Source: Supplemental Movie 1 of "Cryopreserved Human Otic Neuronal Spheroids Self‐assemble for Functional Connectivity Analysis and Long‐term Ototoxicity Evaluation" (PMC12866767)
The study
The authors make spheroids containing neurons resembling spiral ganglion neurons of the inner ear from human embryonic stem cells, by way of frozen pre-placodal ectoderm cells. They test the neurons' function, their relations with other tissues in coculture, and their responses to ototoxic drugs.

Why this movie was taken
It belongs to the live imaging of a three-part coculture in Matrigel: an otic spheroid, a human cortical organoid and a piece of the middle turn of the postnatal day 3 mouse cochlear basilar membrane. Only the otic spheroid carries AAV-CaMKIIa-GCaMP6s (green), a calcium indicator expressed in glutamatergic neurons; the other two tissues are unlabelled. Imaging on a Leica SP8 confocal began after 24 h of incubation, with a stated interval of 15–20 min. The single panel is a 3D rendering with axes in µm; scale bar 150 µm. The printed clock runs from 0 to about 37 h; the text states 60 h of tracking. Which unlabelled tissue, if either, lies in this field is not stated.

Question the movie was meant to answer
What do the labelled neurons of the spheroid and any processes they have do over time in the coculture?

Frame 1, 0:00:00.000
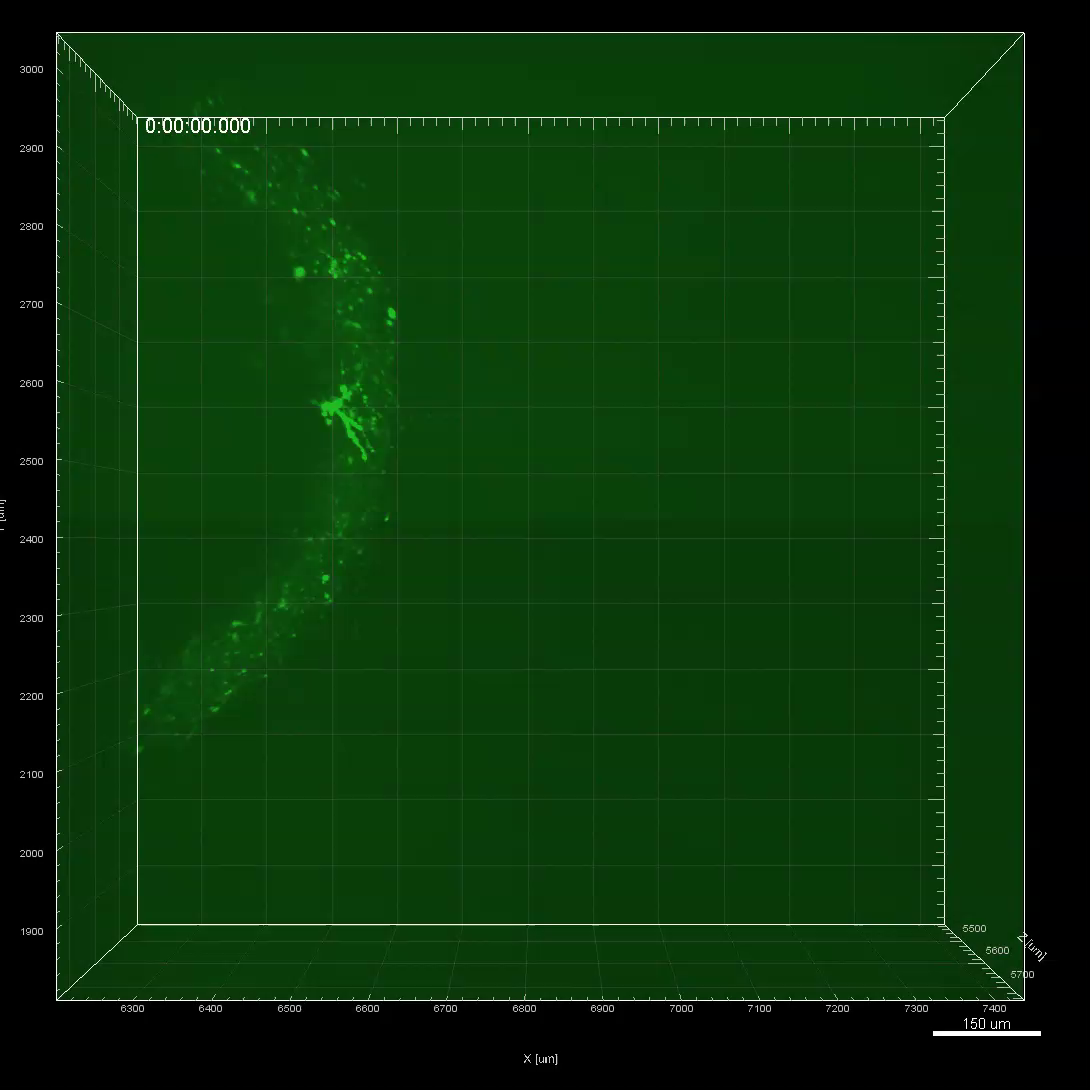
The otic spheroid is a ball of human stem-cell-derived neurons resembling spiral ganglion neurons, the glutamatergic cells that in the ear carry hair-cell signals to the brainstem. In vivo these neurons are bipolar, with one process reaching the hair cells and the other a central target. Here the cochlear piece offers a peripheral partner, the cortical organoid offers human brain neurons, and Matrigel gives growth cones a laminin-rich substrate. The experiment asks whether the neurons send processes out of the spheroid, and where these go. GCaMP6s brightness combines indicator expression with cytosolic calcium. Sampling every 15–20 min is far too slow to resolve firing, so the reporter mainly traces cell shape and calcium changes that last minutes or longer.

At the start, the labelled neurons lie scattered in a curved band that is probably the spheroid's margin. The dark interior need not lack neurons, since virus and light may both penetrate it poorly. Most labelled cells appear as separate rounded bodies, differing widely in brightness. One very bright group bears thick, beaded processes, and the whole structure spans about 100 µm within the band; its brightness could reflect strong expression or high calcium, including calcium overload in stressed cells. Only a couple of faint dots lie outside the margin beside this group. Fine detail is poorly preserved in this first image, so it cannot show whether thin neurites already cross into the gel after 24 h of coculture. No partner tissue can be identified.

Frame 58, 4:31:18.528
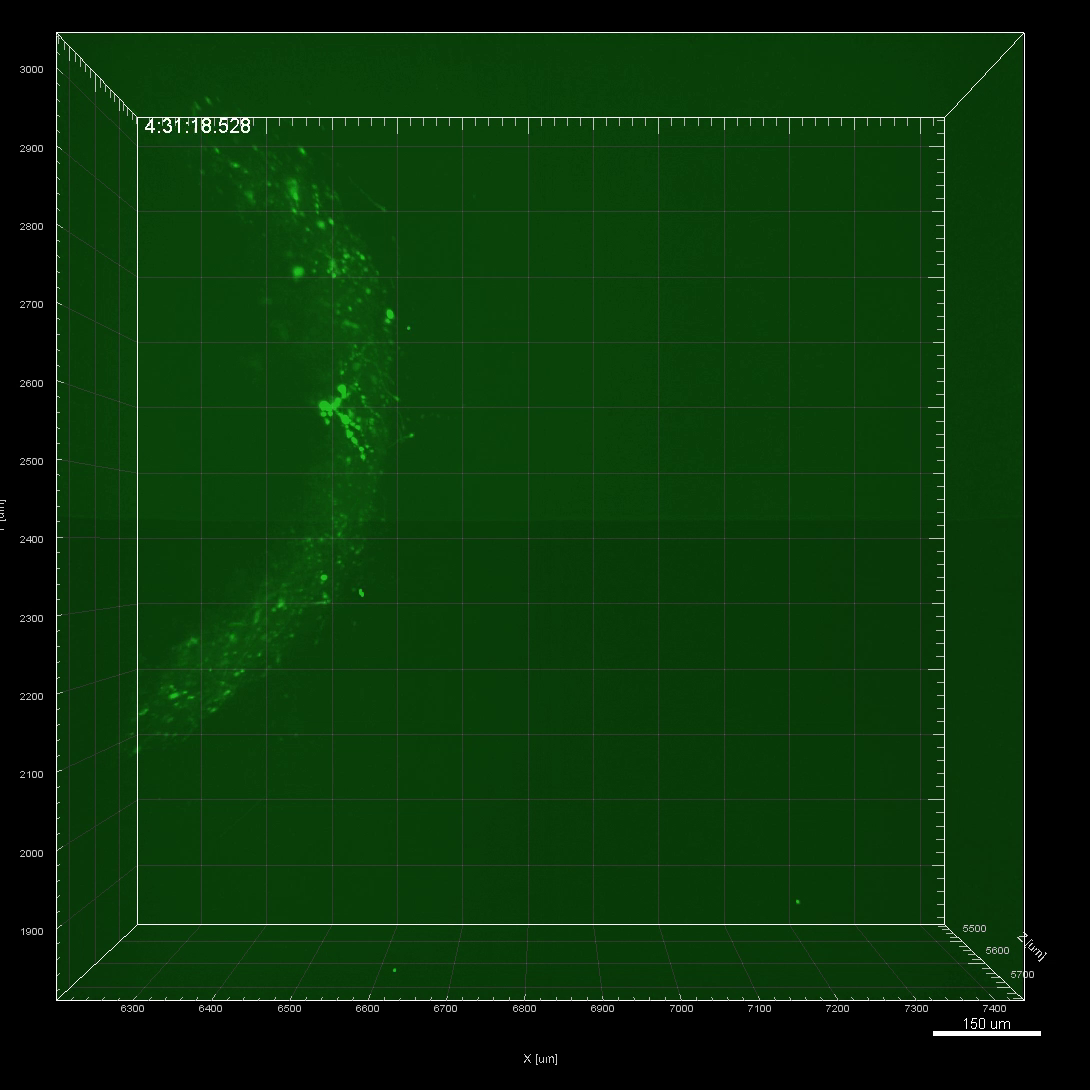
The spheroid's neurons extend neurites along and just beyond the margin, and some show calcium changes that last only minutes. A beaded process beside the bright group already lies 70–80 µm into the gel by 0:57. It then gains no length, so it was probably made before imaging. Growth is clearer elsewhere: the tip of a fine straight neurite moves about 35 µm along the margin between 1:02 and 4:31, and a shorter process appears by about 2 h, its bright swollen tip, probably a growth cone, moving about 20 µm. These rates, near 10 µm per hour, suit slow growth-cone advance. No target can be identified.

Near the upper margin a whole neuron, cell body and processes, lights up in a single sample at about 2:47 and is dark again 15 minutes later. Its surroundings barely change, so a calcium rise explains this better than movement or a focus shift. Another neuron in the lower band flickers repeatedly in the same way, whereas one near the top lights up at about 2:28 and stays bright.

The bright group's thick, nearly continuous processes break into separate beads in place. That resembles the blebbing of degenerating neurites and is compatible with calcium overload, although cell death is not shown. Most cell bodies hold their positions, so outgrowth rather than mass migration dominates.

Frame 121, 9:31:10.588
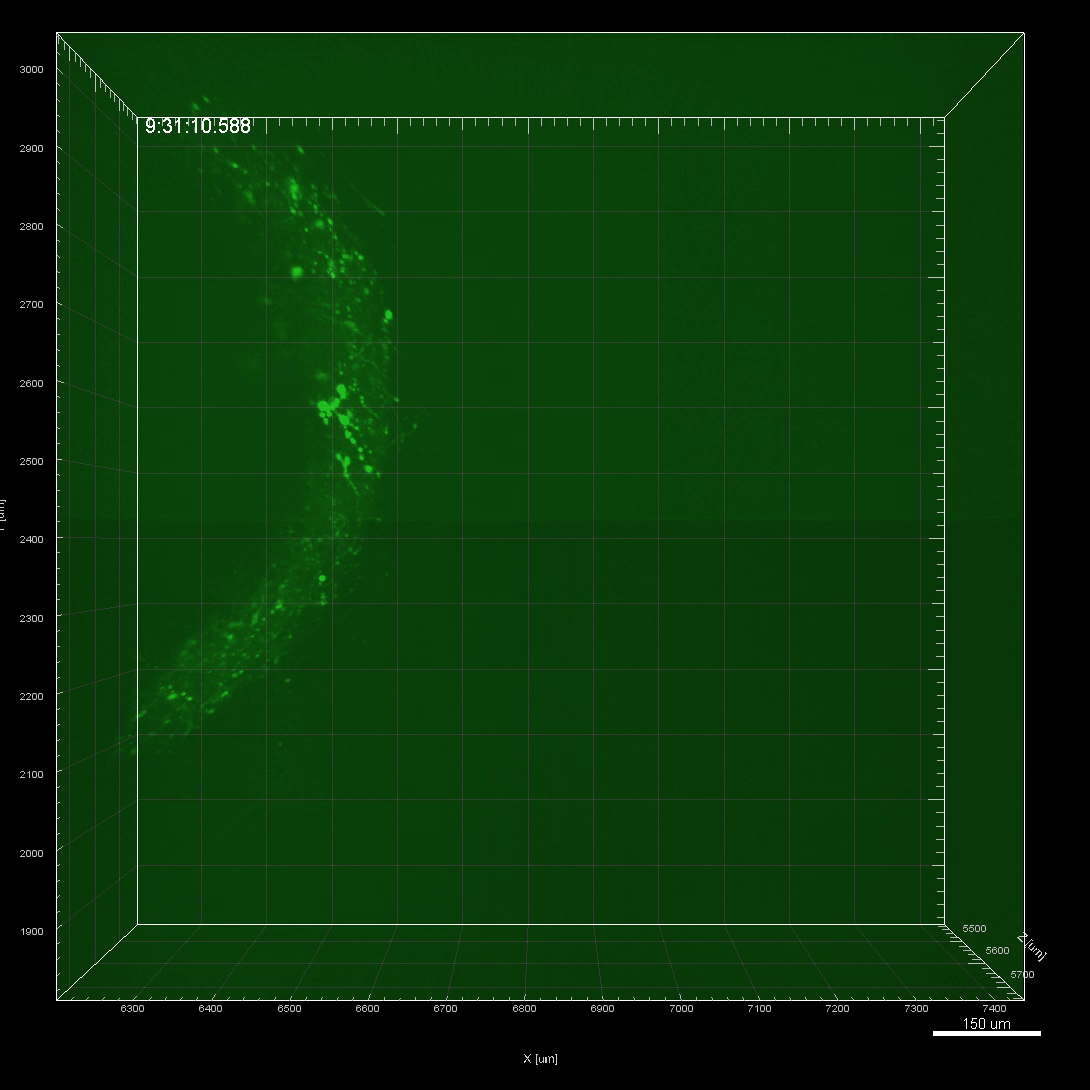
A neuron beside the bright group probably enters sustained high calcium, while neurites beyond the margin first grow and then begin to withdraw. After a small rise at about 9:03, one set of swellings jumps in brightness at about 9:17 and its neighbours follow by 9:31. Together they span about 60 µm and trail a thin process. New GCaMP6s expression normally builds over many hours, so an abrupt rise in calcium in already labelled cells is the likelier cause. The varicose shape resembles neurites swelling under calcium overload, perhaps after membrane damage or stress passed from neighbours, though death is not shown. In the lower band another neuron brightens briefly several times, as at 4:36, 6:54 and 8:39, which shows that calcium in these cells can also rise and recover between samples.

Outside the margin, the short neurite with the bright tip lengthens by roughly 25 µm and curves outward until about 8:50, then thins and partly draws back. The older row of beads next to it loses its outermost members, probably through retraction or degeneration. The straight neurite keeps its tip in place, a growth-cone pause. Outgrowth is therefore active but yields little net gain in these five hours. Most neurons hold position, and no target is reached.

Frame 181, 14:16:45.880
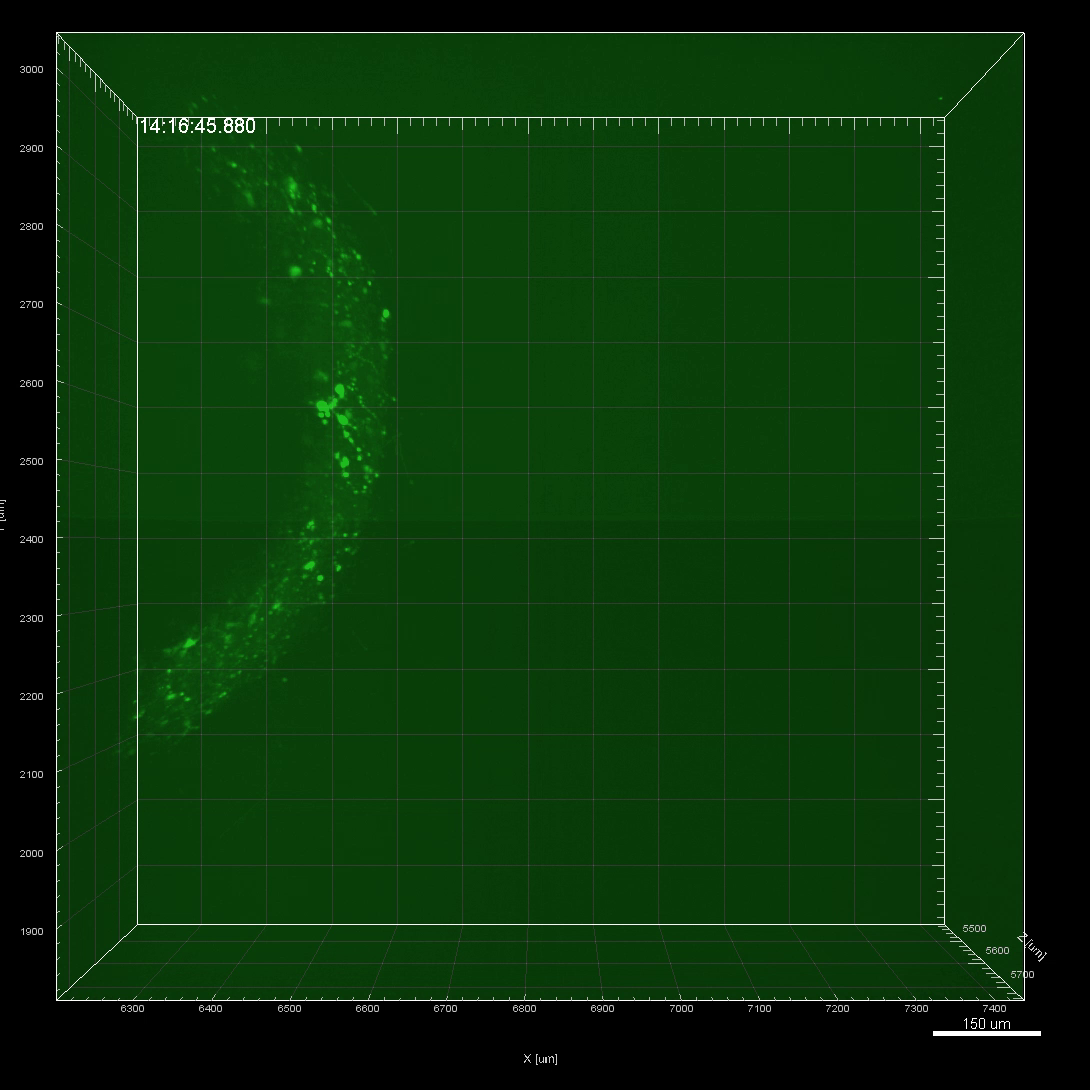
Two groups of neurons about 200 µm apart along the spheroid's margin probably enter sustained high calcium, and a growth cone sets out along the margin. The groups brighten within successive samples, at about 11:16 and 11:30, then stay bright for over two hours, far longer than a firing transient. One group forms rounded swellings resembling the earlier beaded cells. The other site had flickered repeatedly in the hours before, and neighbouring cells do not change together, so calcium fits better than a shift in depth. The near-coincidence could reflect a common stress or chance. In injured brain slices, neurons filled with bright GCaMP become commoner where more cells die, and stop responding to stimulation [PMC11232372]. Death is not reported here.

The first bright group persists, and the neighbour's thin trailing process breaks into a string of beads, which fits neurite degeneration. Part of that neighbour has already dimmed well below its peak, so the bright state is not always lasting.

Outside the margin, a bright tip advances about 55 µm along the spheroid surface, mostly after 11 h, with a thin process lengthening behind it. That trailing process identifies it as a growth cone rather than a migrating cell. Farther down, another short neurite begins to point straight outward and gains about 20 µm. The short curved neurite withdraws, and the straight one draws back by under 10 µm.

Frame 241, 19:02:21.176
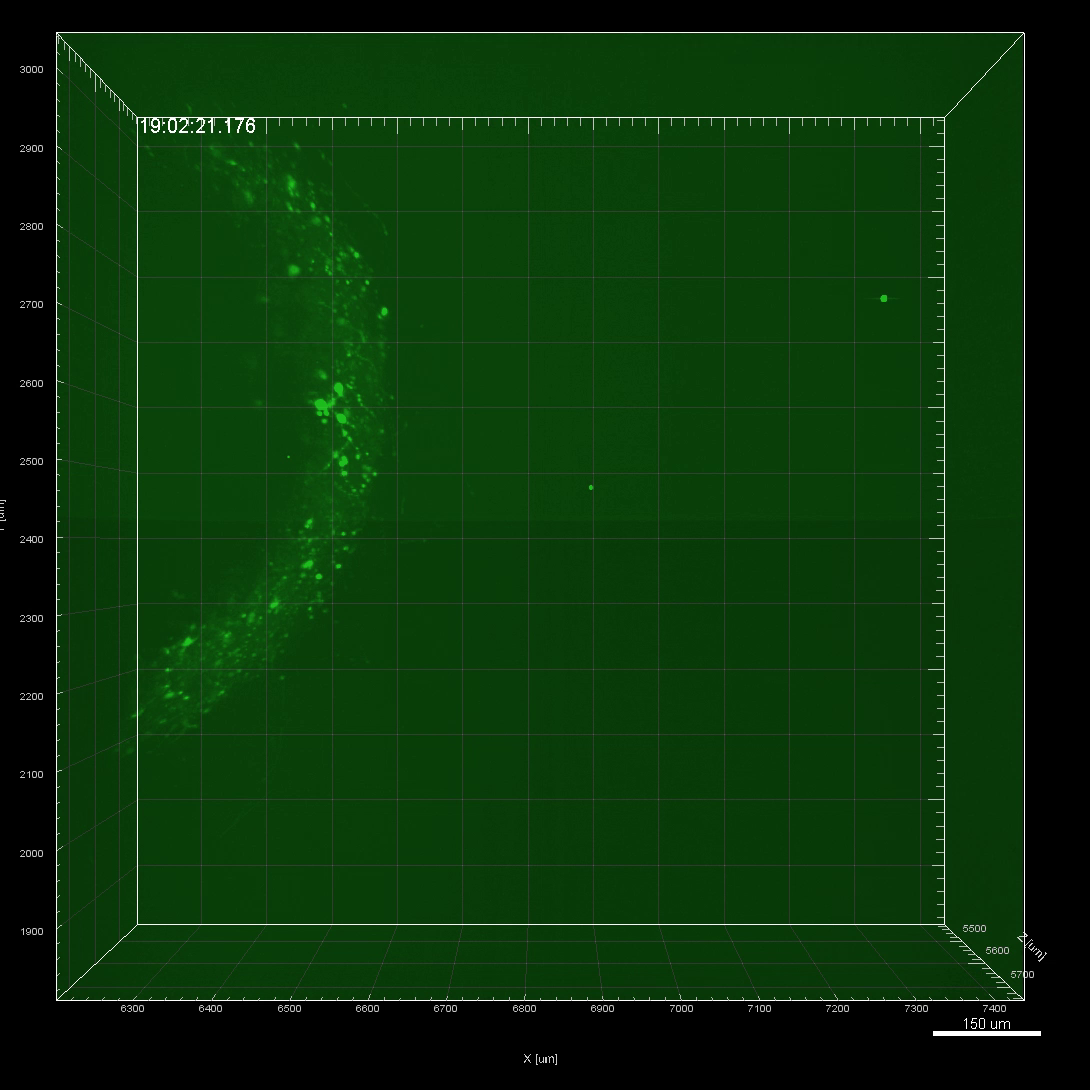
The neurites are now at their most active: several growth cones advance through or along the gel while nearly all cell bodies hold position. The tip on the middle margin moves about 40 µm farther along the spheroid surface by 18 h, drawing a thin process behind it. A second bright tip, about 100 µm outside the band, travels roughly 70 µm in these hours, about 60 µm of that between 15:57 and 18:00. That is near 30 µm per hour, a brisk growth-cone rate. Only a faint trail follows it, so its cell body cannot be found. The neurite pointing straight outward below it gains 15–20 µm.

The straight upper neurite retracts about 25 µm by 16:35, then regrows about 50 µm by 19:02. Such switching is typical of growth cones, whose actin and microtubules repeatedly rebuild the tip.

The beaded groups keep their shapes, and cytosolic GCaMP6s would leak from ruptured cells, so their membranes are probably still intact. In injured sensory axons, swellings likewise keep soluble GFP until they burst [PMC8612704]. Their apparently constant brightness says little, because the brightest cells sit at the display's ceiling. The upper-margin neuron that flashed at 2:47 lights again for about half an hour near 16:30, then recovers, so not every neuron that brightens is failing.

Other bright spots far out in the gel appear at single time points without a track, so they are probably drifting fragments. No partner tissue can be identified.

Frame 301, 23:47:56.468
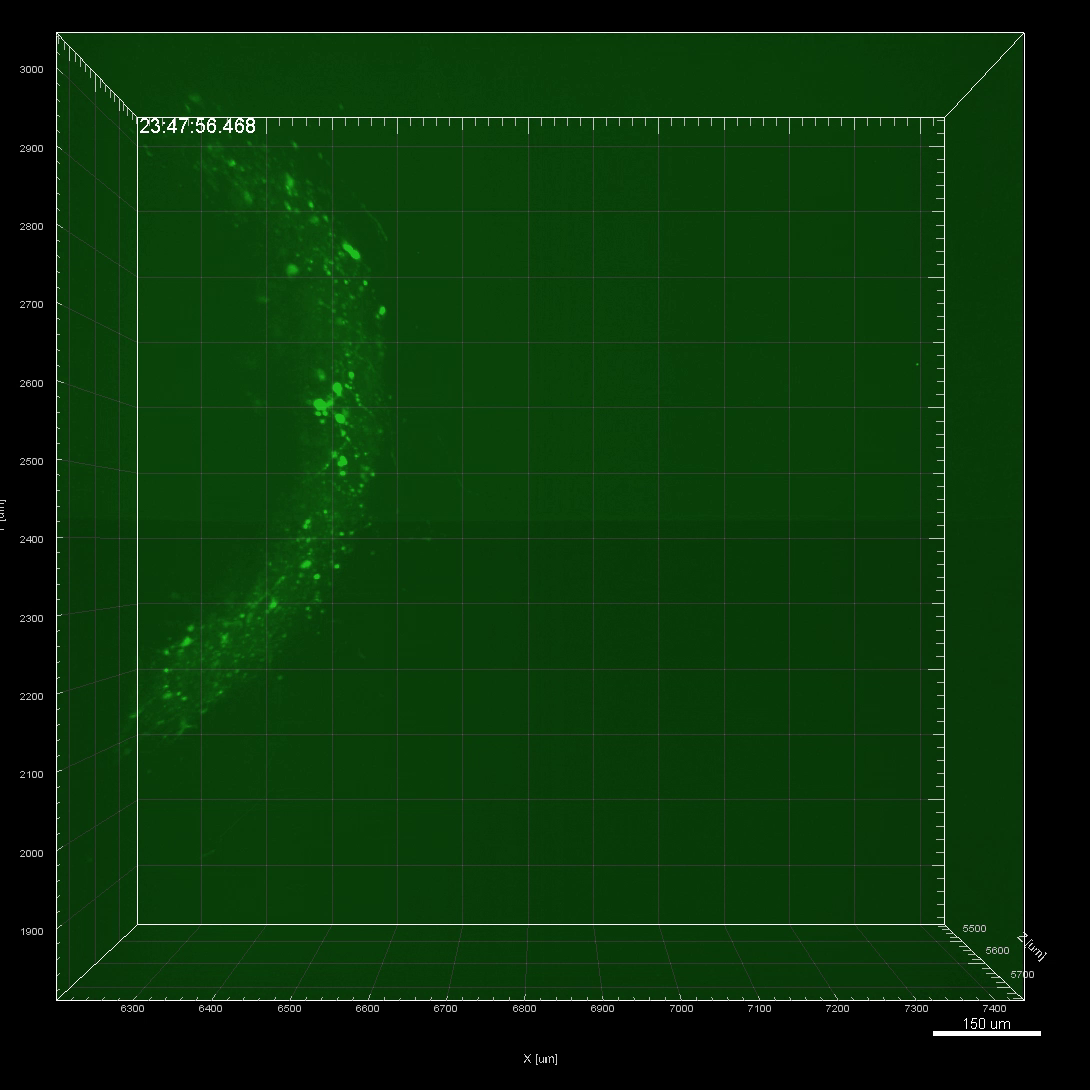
Another neuron at the spheroid's margin has probably entered sustained high calcium, while its neighbours stay quiet. Where only small labelled spots were visible before, an elongated profile about 30 µm long lights up in two successive samples between about 21:35 and 21:50, then keeps its shape for two hours. This onset again looks too sudden for new GCaMP6s synthesis, and the plateau far outlasts a firing transient. Persistent calcium entry or failed calcium clearance in a stressed cell would fit, but so would a labelled cell or thick neurite moving into view. Only one site brightens and the older bright groups barely change, so a spheroid-wide stress or a general depth shift is less likely.

The growth cones now mostly pause. The straight neurite near this cell gains about 10 µm by 19:50 and then holds. The tip that had travelled outside the band also stays nearly still, while a thin strand about 100 µm long becomes traceable behind it, probably its own neurite filling with indicator or calcium. The strand fades before reaching the margin, so its cell of origin remains unknown. The straight outward process below it gains only about 5 µm. Spots elsewhere in the gel still come and go within single samples, as drifting fragments would.

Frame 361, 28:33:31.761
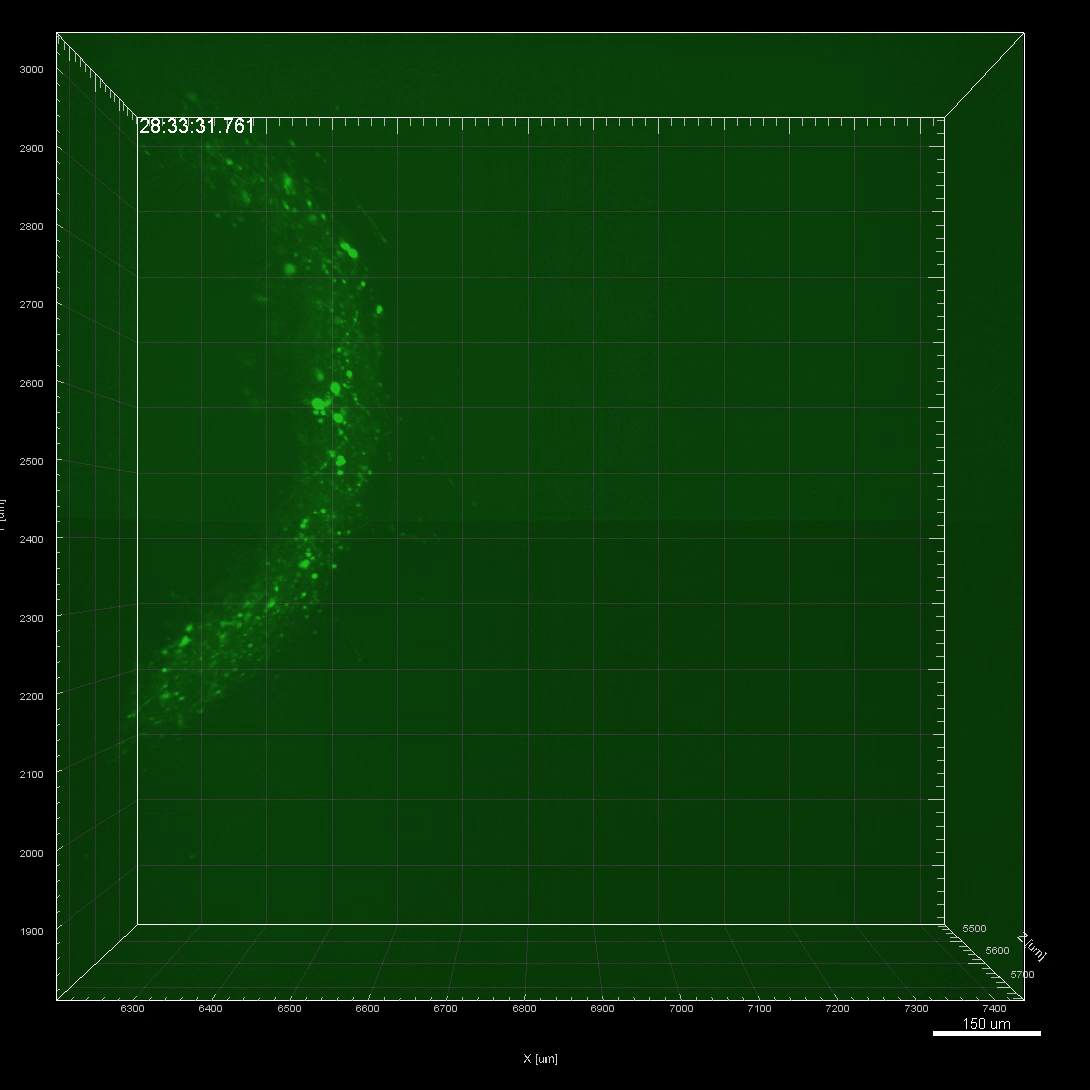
Neurites already laid down in the gel persist and advance only slowly, while nearly all the cell bodies stay put. About 100 µm outside the band, beyond the bright beaded group, the strand behind the former travelling tip remains in place and its tip makes little outward progress. It is therefore a standing neurite, not a new arrival. Just below, the process pointing straight outward becomes more continuous, then varicose, and its far end gains perhaps 10–15 µm. The growth cone on the middle margin moves about 25 µm farther along the spheroid surface between 23:48 and 27:46. A thin neurite on the lower margin also becomes traceable over a greater length.

Such small gains over almost five hours suggest growth cones that mostly pause, although GCaMP6s filling existing thin processes would look similar. The outer strand cannot be traced back to a cell body, and no partner tissue is visible. The upper straight neurite barely advances.

The neuron that lit up most recently has kept its shape for over six hours without visible collapse. That argues against rapid rupture, and favours a stably altered cell or one that moved into view; its brightness sits at the display's ceiling, so a partial fall in calcium could go unseen.

